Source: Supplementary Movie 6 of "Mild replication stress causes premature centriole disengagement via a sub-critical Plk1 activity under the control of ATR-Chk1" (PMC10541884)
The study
The authors use untransformed human retinal pigment epithelial cells (hTERT-RPE1) to ask how mild DNA replication stress affects the centrosome cycle and cell division. They slow replication with a low dose of the DNA polymerase inhibitor Aphidicolin and combine it with inhibitors of cell-cycle and DNA-damage-response kinases.

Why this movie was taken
It is one of a set of live recordings comparing control cells, Aphidicolin, two different Wee1 inhibitors, and their combinations. Here the cells received Aphidicolin plus the second Wee1 inhibitor (MK1775, 0.5 µM). Wee1 is a kinase that restrains Cdk1 and so mitotic entry. Cells stably express EB3-GFP (green, growing microtubule ends, used as the mitotic spindle marker) and H2B-mCherry (red, DNA). Single merged panel, widefield fluorescence with a 60x objective; one image every 3 min, clock printed as hours:minutes from 00:00 to 01:57, played at 5 frames per second. Scale bar 5 µm.

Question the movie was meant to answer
What do the spindle, including its number of poles, and the DNA look like over time in a cell given both drugs?

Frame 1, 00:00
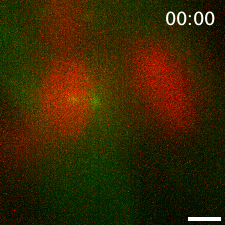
These RPE1 cells divide by building a spindle between two centrosomes, each normally a pair of centrioles in a matrix that nucleates microtubules. The centrosome duplicates once per cycle alongside the DNA, and the two copies part around mitotic entry, so each spindle pole normally holds one centriole pair. Wee1 holds Cdk1 inactive until replication is finished. Aphidicolin slows the polymerases, and MK1775 lifts the Wee1 brake, so a cell may enter mitosis with under-replicated DNA and Cdk1 activity that is too high too early. The test is whether the spindle still forms with two poles and whether the chromosomes still segregate cleanly.

For now the cells are in interphase or, at the latest, just approaching mitosis: H2B-mCherry fills two broad, smooth nuclei with no condensed chromosomes, and EB3-GFP shows no spindle. One nucleus has two faint EB3 foci about 3 µm apart, one overlying it and one at its edge. They are probably centrosomes, where growing microtubule ends concentrate, and their spacing would fit a duplicated pair beginning to separate in G2. The widefield blur leaves open whether either focus contains more than one centrosome or split centrioles, so pole number cannot yet be judged.

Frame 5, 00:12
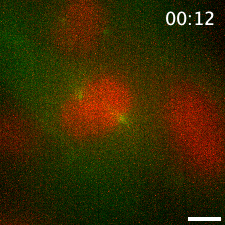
The central cell's two EB3 foci behave as a separating centrosome pair. They move from about 3 to 7 µm apart in 12 min, at a fairly steady 0.3 µm/min, and end on opposite sides of the nucleus. Drift shared with the neighbouring nucleus cannot explain this widening. It makes late G2 or early prophase more likely than the earlier open reading of interphase.

In other human cells, Cdk1 and Plk1 promote this step. Kinesin-5 (Eg5) slides antiparallel microtubules apart, and dynein on the nuclear envelope holds centrosomes against the nucleus. Similar forces probably act here: the nuclear outline is notched at both foci by 00:12, as if the asters press into it. H2B remains diffuse without distinct chromosomes, though blur could hide early condensation, so envelope breakdown is not evident.

The pair is so far arranged for a bipolar spindle, but a focus could still contain centrioles that later split. Fainter foci flank the upper nucleus, perhaps a second cell with separated centrosomes.

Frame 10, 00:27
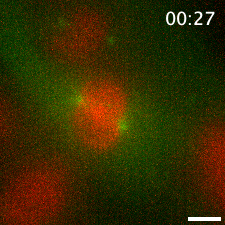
The central cell finishes the main phase of centrosome separation and now holds the pair across its nucleus without yet entering mitosis. The centrosomes keep parting until 00:18, when they are nearly 9 µm apart, then come back to roughly 6.5 to 7.5 µm. Opening forces are therefore probably balanced by centrosome anchoring to the nucleus.

The nucleus turns or deforms toward a narrower shape between the centrosomes, while their axis ends at nearly its original angle. Asters pressing on a still-closed nucleus could do this, though tilt could contribute. Its projected area falls from about 60 to 52 µm² and H2B-mCherry becomes slightly brighter, which fits early condensation, but focus could mimic it. No separate chromosomes or spindle fibres appear.

EB3-GFP at the centrosomes fluctuates from frame to frame without a lasting gain, so maturation into stronger microtubule nucleators is not yet evident. With two foci, the arrangement remains bipolar. The upper nucleus's flanking foci also part, from about 6.5 to 8 µm, strengthening the case for a second cell preparing to divide.

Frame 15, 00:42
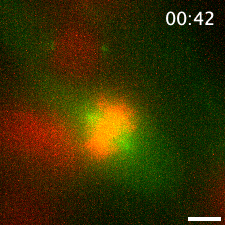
The central cell has entered mitosis and is building a spindle from its two separated centrosomes. Nuclear envelope breakdown probably falls between 00:30 and 00:36. EB3-GFP over the chromatin clearly exceeds that in the surrounding cytoplasm at 00:33, and the smooth nuclear outline has become a lobed, angular H2B mass by 00:36. The rise continues to 00:42, as expected if EB3 and growing microtubules enter the former nuclear space, although signal from above or below the DNA contributes in widefield. Both centrosomes have also brightened as breakdown nears, probably through maturation.

The foci draw in from about 7.5 to 6 µm by 00:39, then open again to about 7 µm by 00:42. Loss of the nucleus as a spacer, with new inward forces, could explain the first step, and kinesin-5 sliding in a growing spindle the second; tilt could contribute to both. By 00:42 the chromosomes form a compact, ragged band across the pole axis. This is prometaphase, with alignment incomplete.

Only two poles are resolved, so neither has visibly split. The upper cell keeps its foci about 8 µm apart without condensing, so wide separation alone does not mean imminent mitosis.

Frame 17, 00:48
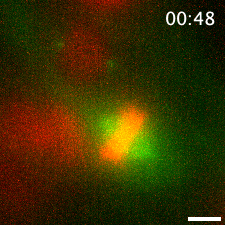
The central cell has gathered its chromosomes into a metaphase-like plate on a bipolar spindle. The ragged H2B-mCherry mass thins from about 5.5 to 4 µm along the spindle and ends as a straight-edged bar, nearly perpendicular to the pole axis. A projection on the flank nearer the upper cell persists at 00:45 but is gone by 00:48, probably a late chromosome arm or chromosome drawn into the plate. In other human cells, kinetochore attachments, chromokinesins and CENP-E drive this congression.

The spindle lengthens as alignment proceeds: the poles reach about 8 µm apart at 00:45 and remain near 7.5 to 8 µm at 00:48, probably through kinesin-5 sliding. EB3-GFP now fills a broad wedge on each side of the plate, as expected for dense half-spindles. Alignment comes roughly 12 to 18 min after likely envelope breakdown, so there is no obvious delay here.

Only two poles are resolved, though the broad wedges could conceal closely spaced centrioles. In the upper cell, the foci turn about 20° around its uncondensed nucleus without separating further.

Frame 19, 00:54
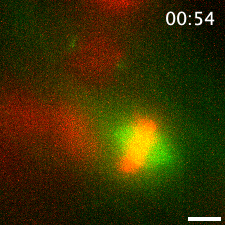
The central cell holds its chromosomes at metaphase on a bipolar spindle, with no sister separation yet. H2B-mCherry remains one bar about 4 µm thick. About 18 to 24 min have passed since probable envelope breakdown, within the usual time for RPE1 cells, which in another study took about 30 min from rounding to division (PMC4946878). The cell may still be satisfying the spindle checkpoint or degrading cyclin B and securin; these markers cannot distinguish the two. The compact plate argues against the gross chromosome scattering that premature entry with unreplicated DNA can cause, but not against small unreplicated stretches.

EB3-GFP strengthens over the middle of the plate, consistent with more growing microtubules there, while the plate's ends stay EB3-poor, as where chromosomes extend beyond the main spindle. The spindle and plate turn together by roughly 5 to 10°, perhaps through cortical dynein pulling on astral microtubules; most of their travel is drift shared with neighbouring nuclei. The poles remain two and about 7.5 µm apart, so no anaphase elongation is evident. The upper cell's nucleus remains uncondensed.

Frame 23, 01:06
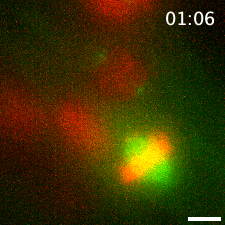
The central cell stays in metaphase but is not cleanly aligned: from 01:00 a small H2B-mCherry patch lies off the plate, near the spindle pole facing the neighbouring nucleus. It is absent at 00:57, then sits about 3.5 to 4 µm from the plate at 01:00, 01:03 and 01:06 and stays on the spindle axis as the spindle turns, so it probably belongs to this cell. It may be an uncongressed polar chromosome or a chromosome fragment; it may have slipped from the plate or turned into focus. A micronucleus or piece of the neighbour cannot be excluded.

The spindle rotates meanwhile. The plate turns by about 25° and the pole axis the same way by about 15°, nearly all after 00:57, with microtubules evidently still gripping the main chromosome mass. In other human cells, dynein at LGN–NuMA sites on the cortex does this; whole-cell turning is also possible, since the upper cell's centrosome axis turns about 15°. The spindle shortens by about 1 µm.

Anaphase has not begun 30 to 36 min after probable envelope breakdown. A chromosome lacking proper attachment could keep the spindle checkpoint active, and Wee1 inhibition early in G2 can itself lengthen mitosis (PMC12008674), but one cell cannot separate these. Only two poles are resolved.

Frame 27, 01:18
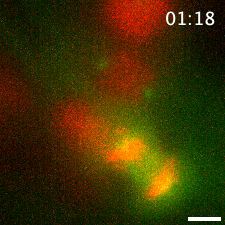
The central cell satisfies its spindle checkpoint and divides its chromosomes into two sets. The plate holds until 01:09, broadens by 01:12 and has parted by 01:15, so anaphase probably began about 35 to 40 min after envelope breakdown. In other human cells, APC/C then destroys securin and cyclin B, separase cuts cohesin, and Cdk1 activity falls. The small polar H2B patch is still about 4 µm off the plate at 01:09 and 01:12, so if it is a chromosome the cell enters anaphase without aligning it.

The H2B-mCherry sets lie about 5 µm apart at 01:15 and 7 µm at 01:18. Their first parting occurs with the poles still only about 7 µm apart, as expected when kinetochore fibres shorten. The poles then part to about 8.5 µm, so spindle elongation accounts for most of the next step. EB3-GFP keeps one focus behind each set while also filling the gap, consistent with two poles and a central spindle.

Segregation is functionally bipolar, but not demonstrably clean. At 01:15 a small H2B patch trails from one end of the outer set, perhaps a lagging chromosome or long arm, and is no longer distinct at 01:18. At 01:18 another faint patch lies behind the inner set, on its pole side, where the polar patch would be expected. No obvious thick bridge persists, though ultrafine bridges from under-replicated DNA would be invisible here.

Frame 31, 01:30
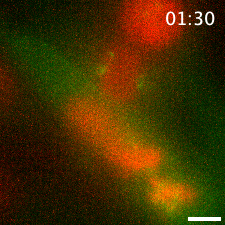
The central cell passes from late anaphase into telophase and is probably completing furrow ingression, while two daughter nuclei start to form. The H2B-mCherry sets reach about 8 µm apart at 01:21, then draw back to 6.5 to 7 µm by 01:27 to 01:30, so spindle elongation has ended; the inner set's overlap with the neighbouring nucleus makes these distances approximate. EB3-GFP between them shrinks from a broad bridge to a narrow remnant by 01:21, consistent with a furrow bundling the midzone, though no membrane is labelled.

Both sets become dimmer and smoother by 01:27 to 01:30, as expected when falling Cdk1 activity allows decondensation and envelope reassembly; defocus may contribute. The outer daughter's set turns, with one EB3-rich region moving around it, probably its centrosomal aster.

At 01:30 this set tapers toward its sister, possibly a nuclear lobe or chromatin strand; a continuous bridge is not resolved. The faint patch beside the other set is visible at 01:24 but then lost, leaving a micronucleus unproven.

The upper cell, still uncondensed, shows a third EB3 focus at 01:30, about as bright as its fainter centrosome. It lies about 3 µm from the other centrosome and is joined to it by a curved strand, so it could be the tip of a microtubule bundle or a split-off nucleating centre; one frame cannot decide.

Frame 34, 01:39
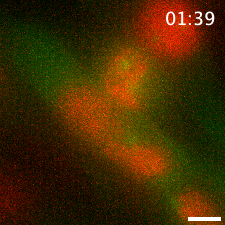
The upper cell now enters mitosis, while the central cell's daughters return toward interphase. The upper cell's nuclear envelope probably breaks down between 01:36 and 01:39. Its smooth nucleus becomes a brighter, indented H2B-mCherry mass, and EB3-GFP rises over it as growing microtubules presumably reach the chromosomes. Its two foci draw in from about 6 to 4 µm, with their axis turning about 45°, mostly in the last 3 min. Inward spindle forces or tilt could explain the shortening. The third focus fades to a trace at 01:33 and does not become a lasting extra pole, which favours a passing microtubule bundle without excluding split centrioles. Two poles are resolved, but this spindle is only beginning to form.

The daughter nuclei move from about 6.5 to 10 µm apart, probably as the cells respread. Their H2B keeps dimming and smoothing, consistent with decondensation. The outer nucleus's taper rounds off with no bridge resolved, which weakens the chromatin-strand reading. Its EB3-rich region now faces its sister, perhaps a centrosome moving toward the intercellular bridge, or bridge microtubules themselves.

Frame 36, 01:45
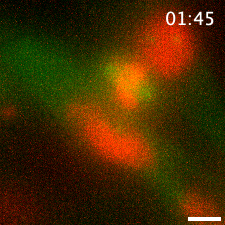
The upper cell passes through prometaphase and builds a bipolar spindle. Its poles go from nearly 4 to about 6 µm apart by 01:42, as their axis swings roughly 35°, then reach about 6.5 µm with little further turning. Kinesin-5 sliding could drive this, but the sudden opening with rotation suggests the earlier shortening was partly tilt. H2B-mCherry contracts from an indented mass into a bright, ragged bar lying across the pole axis, so chromosomes are congressing within about 6 to 9 min of probable envelope breakdown. EB3-GFP strengthens at both poles and over the chromatin, consistent with a denser spindle. Only two poles are resolved.

The central cell's daughters move apart, from about 10 to roughly 14 µm, probably by respreading and migrating. The inner nucleus now overlaps its neighbour, so its added H2B brightness is probably summed signal rather than recondensation. No chromatin bridge is resolved.

The uppermost nucleus shows two EB3 foci about 3.5 µm apart, possibly duplicated centrosomes.

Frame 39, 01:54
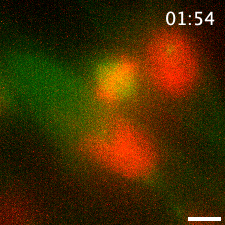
The upper cell reaches a metaphase-like state on a bipolar spindle. Its ragged H2B-mCherry bar becomes a straighter plate perpendicular to the pole axis by 01:48, about 9 to 12 min after probable envelope breakdown, and is held through 01:54 without sister separation. EB3-GFP spreads from focused poles into broad wedges on both flanks, as half-spindles would. The wedge centres draw in from about 6.5 to 4.5 to 5 µm, fastest before 01:48, probably through spindle compaction, tilt, or growing ends lying further inside the poles. Only two poles are resolved, so centriole splitting is not evident, though the wedges could hide it.

The uppermost nucleus's EB3 foci converge to about 1.5 µm and merge by 01:54, weakening any reading of progressive separation; this may be a still-linked pair, or tilt.

The central cell's daughters remain in interphase-like form. The EB3-bearing connection between them thins, perhaps a stretched intercellular bridge, with no chromatin strand resolved as the outer nucleus leaves the field.

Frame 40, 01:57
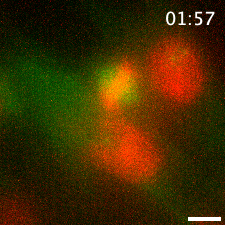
The upper cell ends the recording in metaphase, about 18 to 21 min after probable envelope breakdown, with its sisters still together. H2B-mCherry stands out as a cleaner, narrower bar between the EB3-GFP wedges, whose centres lie about 5 µm apart, so the spindle is no longer compacting. Tighter alignment could explain the sharper plate, though slight rotation or refocusing could too. With no anaphase seen, its segregation remains unknown.

The uppermost nucleus again shows two EB3 foci, about 2 µm apart. The merger at 01:54 was therefore probably tilt or limited resolution, and fits a duplicated, still-close centrosome pair. Its H2B remains uncondensed.

The EB3-bearing connection between the central cell's daughters is fading, so abscission cannot be judged.

Overall, one treated cell completed a bipolar division and another built a bipolar spindle. Multipolarity is not evident here, but without a centriole marker, prematurely disengaged centrioles within either pole cannot be excluded.

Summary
RPE1 cells separate their duplicated centrosomes before mitosis, so each can organise one spindle pole, and the spindle then aligns and segregates the chromosomes. Under Aphidicolin plus MK1775, the central cell followed this course. Its EB3 foci moved from about 3 to 7 µm apart between 00:00 and 00:12. Its nuclear envelope probably broke down between 00:30 and 00:36. The poles drew in to about 6 µm, then the spindle lengthened to about 8 µm as a plate formed between two poles by 00:48. From 01:00 to 01:12 a small H2B patch lay off the plate near one pole. Anaphase was evident by 01:15, having begun roughly 35 to 40 min after breakdown, and the H2B sets reached about 8 µm apart at 01:21. They then decondensed into two daughter nuclei, while narrowing EB3 signal between them suggested furrowing.

The upper cell had separated centrosomes from the start, entered mitosis at about 01:36 to 01:39, and held a bipolar metaphase-like spindle from 01:48 to the end. Other nuclei stayed uncondensed.

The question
The movie answers partly. Both mitotic cells show two resolved poles: the central cell from 00:33 through anaphase at 01:18, and the upper cell from about 01:42 to 01:57. No third mitotic pole is seen, although the upper cell shows a third EB3 focus for one frame at 01:30, before mitosis. The paper's Aphidicolin-only recording does resolve extra EB3 poles, so widely spaced ones should have been visible here. The central cell's DNA condenses, aligns as one main bar with a small off-plate patch, and separates into two sets at 01:15 to 01:18, giving two nuclei by 01:39. The upper cell's DNA aligns, but its anaphase is not recorded.

The 3-min interval and widefield blur could hide brief or closely spaced extra poles, small lagging chromosomes and ultrafine bridges. EB3 does not count centrioles, and one example cell per recording cannot show how often either drug changes the outcome.

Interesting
1. The upper cell holds widely separated centrosomes, about 6.5 µm apart at 00:00 and near 8 µm from 00:27 to 01:27, without entering mitosis until about 01:36, despite Wee1 inhibition. Enough Plk1 or Cdk1 activity for separation, but too little for entry, could explain this. The delay is clear, its cause a guess. Kinase-activity reporters with PCNA and centrin markers, in single- and double-drug cells, would test it.

2. The off-plate H2B patch stays about 3.5 to 4 µm from the plate, on the spindle axis, through five frames as the spindle turns. It could be a polar chromosome or fragment and could hold the checkpoint on: this cell took about 35 to 40 min from breakdown to anaphase, against roughly 20 to 25 min in the paper's single control cell. A second patch trails one set at 01:15. Replication stress raises lagging DNA in RPE1 cells (PMC6687892). The polar patch itself is clear; its identity and its link to the delay are uncertain, and a neighbour's micronucleus is possible. Confocal imaging with a centromere marker, plus PICH and 53BP1 staining, would distinguish these.

3. The metaphase plate turns about 25°, and the pole axis about 15°, between 00:57 and 01:06. Cortical dynein may be orienting division, but whole-cell turning is possible. The rotation is clear, the mechanism uncertain. A membrane marker with LGN or NuMA depletion would test it, and more untreated cells would show whether it is drug-related.

